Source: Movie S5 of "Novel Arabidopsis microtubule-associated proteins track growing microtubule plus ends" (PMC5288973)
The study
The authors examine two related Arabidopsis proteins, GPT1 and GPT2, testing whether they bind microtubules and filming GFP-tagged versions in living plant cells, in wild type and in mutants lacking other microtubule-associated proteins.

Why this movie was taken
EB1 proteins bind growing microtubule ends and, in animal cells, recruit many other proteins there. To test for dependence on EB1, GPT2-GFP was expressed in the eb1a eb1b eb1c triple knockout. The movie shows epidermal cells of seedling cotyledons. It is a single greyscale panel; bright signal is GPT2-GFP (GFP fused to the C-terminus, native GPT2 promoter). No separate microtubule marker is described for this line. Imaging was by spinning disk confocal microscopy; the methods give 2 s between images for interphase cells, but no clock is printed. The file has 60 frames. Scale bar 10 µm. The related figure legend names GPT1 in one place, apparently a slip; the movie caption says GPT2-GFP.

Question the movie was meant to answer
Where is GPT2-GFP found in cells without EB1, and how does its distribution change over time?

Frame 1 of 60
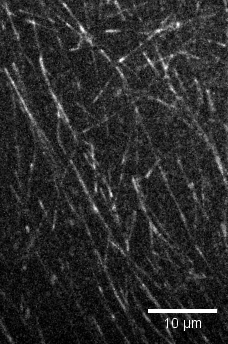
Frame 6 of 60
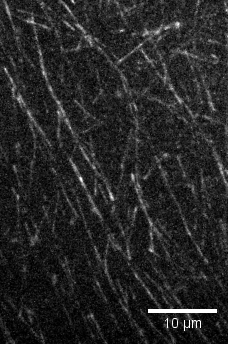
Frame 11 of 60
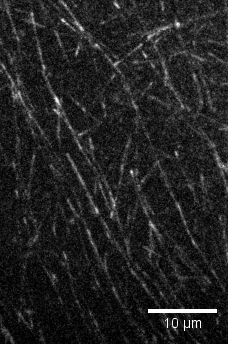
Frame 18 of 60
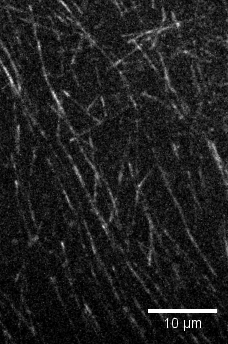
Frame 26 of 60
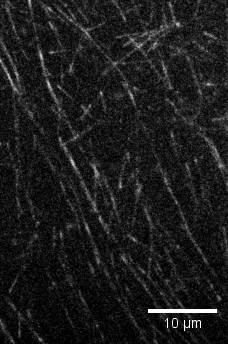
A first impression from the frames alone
GPT2-GFP stays concentrated at advancing filament ends although all three EB1 proteins are missing. Seen: bright ends advance several µm over tens of frames with dimmer label behind, at about 3.5-6 µm/min if the interval is 2 s. Known: many animal tip trackers depend on EB1, and plus ends are the fast-growing ends here. Inference: GPT2 recognises the growing end itself, tubulin conformation, or another end-binding protein. Because weak lattice label is also present, the tip preference needs measuring and not only seeing.

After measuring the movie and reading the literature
GPT2 marks growing microtubule tips without EB1
In one filmed plant cell area lacking all three EB1 proteins, 21 tracked microtubule ends carried extra GPT2 as they grew, which is what the source paper made this movie to show and already plots.

What cannot be shown comes first. The eb1 line has no tubulin marker, so the decisive test, GPT2 against tubulin at the same ends, cannot be run on this movie. The nearest substitute, pixels where a filament newly appears regardless of tip brightness, found no significant early excess of GPT2: 0.04, 95% -0.04 to 0.12. The same test finds GPT1 tips in both GPT1 movies, and no positive excess in any of three GPT2 movies. Average GPT2 enrichment is therefore weak.

Selected ends do show it. In one field, 21 bright ends advanced in frames 9-60 at a median 4.8 µm/min, given the 2 s interval. All 21 were brighter than the lattice behind, and in 17 of 21 the lattice exceeded the level ahead. The mean profile is a comet, with lattice 0.16 of tip, or 0.28 for the 12 ends entering clearer cortex. Several tracks overlap other filaments, and the reader's oblique example is partly bright because it crosses thick tracks. Drift is absent and bleaching was normalised.

Wild-type GPT2 gives a similar tip-to-lattice ratio; the difference is 0.08 on a log scale, -0.05 to 0.14. With wild-type arrivals selected on tubulin, GPT2 stays level (0.01) where tubulin builds up later (-0.15), which supports a modest enrichment over tubulin. At GFP-selected tracks GFP is more tip-biased in 16 of 16 wild-type and 8 of 9 spr1 tracks, although tubulin is itself brighter at the tip in 11 of 16 and 7 of 9.

So EB1 is very probably not needed for GPT2 enrichment at these ends. How GPT2 finds them is untested: binding to stabilised microtubules is direct, but both end recognition and hitchhiking on another protein remain possible, as the authors say.

None of this is new. Figure S3 shows this cell and plots 20 microtubules, with lattice about 0.15-0.2 of peak. Those profiles come from hand-drawn lines on visible particles, so they share my selection. The text already says GPT2 tip labelling is weaker than GPT1's and that lattice label remains. EB-independent tip tracking is also known for human TACC3. The finding is real, modest and already published.

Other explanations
1) Hitchhiking on another tip protein (SPR1 relatives, CLASP, MOR1), about 35-40% as the mechanism: compatible with EB1 independence. spr1 alone does not abolish bright ends (n=9), but SPR1 has relatives and eb1 spr1 was not combined.
2) Overlaps or bundles make the bright ends, about 7% as full explanation. For: several tracks and the oblique example coincide with other filaments. Against: 12 of 21 tracks enter clearer cortex and still show it.
3) Selection of bright segments, or tip brightening that tubulin shares, about 8%. For: unselected test null in this movie; tubulin mildly brighter at tips; no tubulin marker in the eb1 line, so the decisive test cannot be run here. Against: tubulin-selected wild-type arrivals separate GFP from tubulin.
4) Residual EB1, about 3%: the alleles are reported as a knockout; not testable from the movie.
5) Bleaching of older label, under 5%: not separately tested; the arrival/reversal difference and the tubulin comparison make it unlikely.

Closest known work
PMC5288973 (opened, source): the same finding, movie and plotted profile; nothing is left as new beyond my estimate that unselected GPT2 tip enrichment is weak, which its text already says in qualitative form. PMC6124560 (opened): eb1a-2 eb1b-3 loss leaves growth and shrinkage rates unchanged; different question, no GPT2 found in the passages read. PMC4365485 (opened, passages): human TACC3 with ch-TOG tracks tips independently of EB1/EB3; same kind of behaviour, different protein and organism. PMC7041679 (opened, one passage): CLASP2; not a direct match.

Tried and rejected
Hand-drawn kymograph lines mostly crossed bundles; replaced by automated tracks. My first reading of the arrival trace as a small overshoot (1.09) is withdrawn: the maximum of a noisy trace is biased, and the block bootstrap includes zero. GPT1 eb1 likewise gave 1.22 forward and 1.19 reversed with that cruder measure. The lattice/tip intervals for tubulin overlap those for GPT2 (wild type -0.24 to 0.85; spr1 -0.35 to 1.24), so I replaced that comparison with a paired one. Wild-type speed 7.2 vs eb1 4.8 µm/min: few short tracks, different fields; not read as an EB1 effect. Comet length against speed: too few tracks.

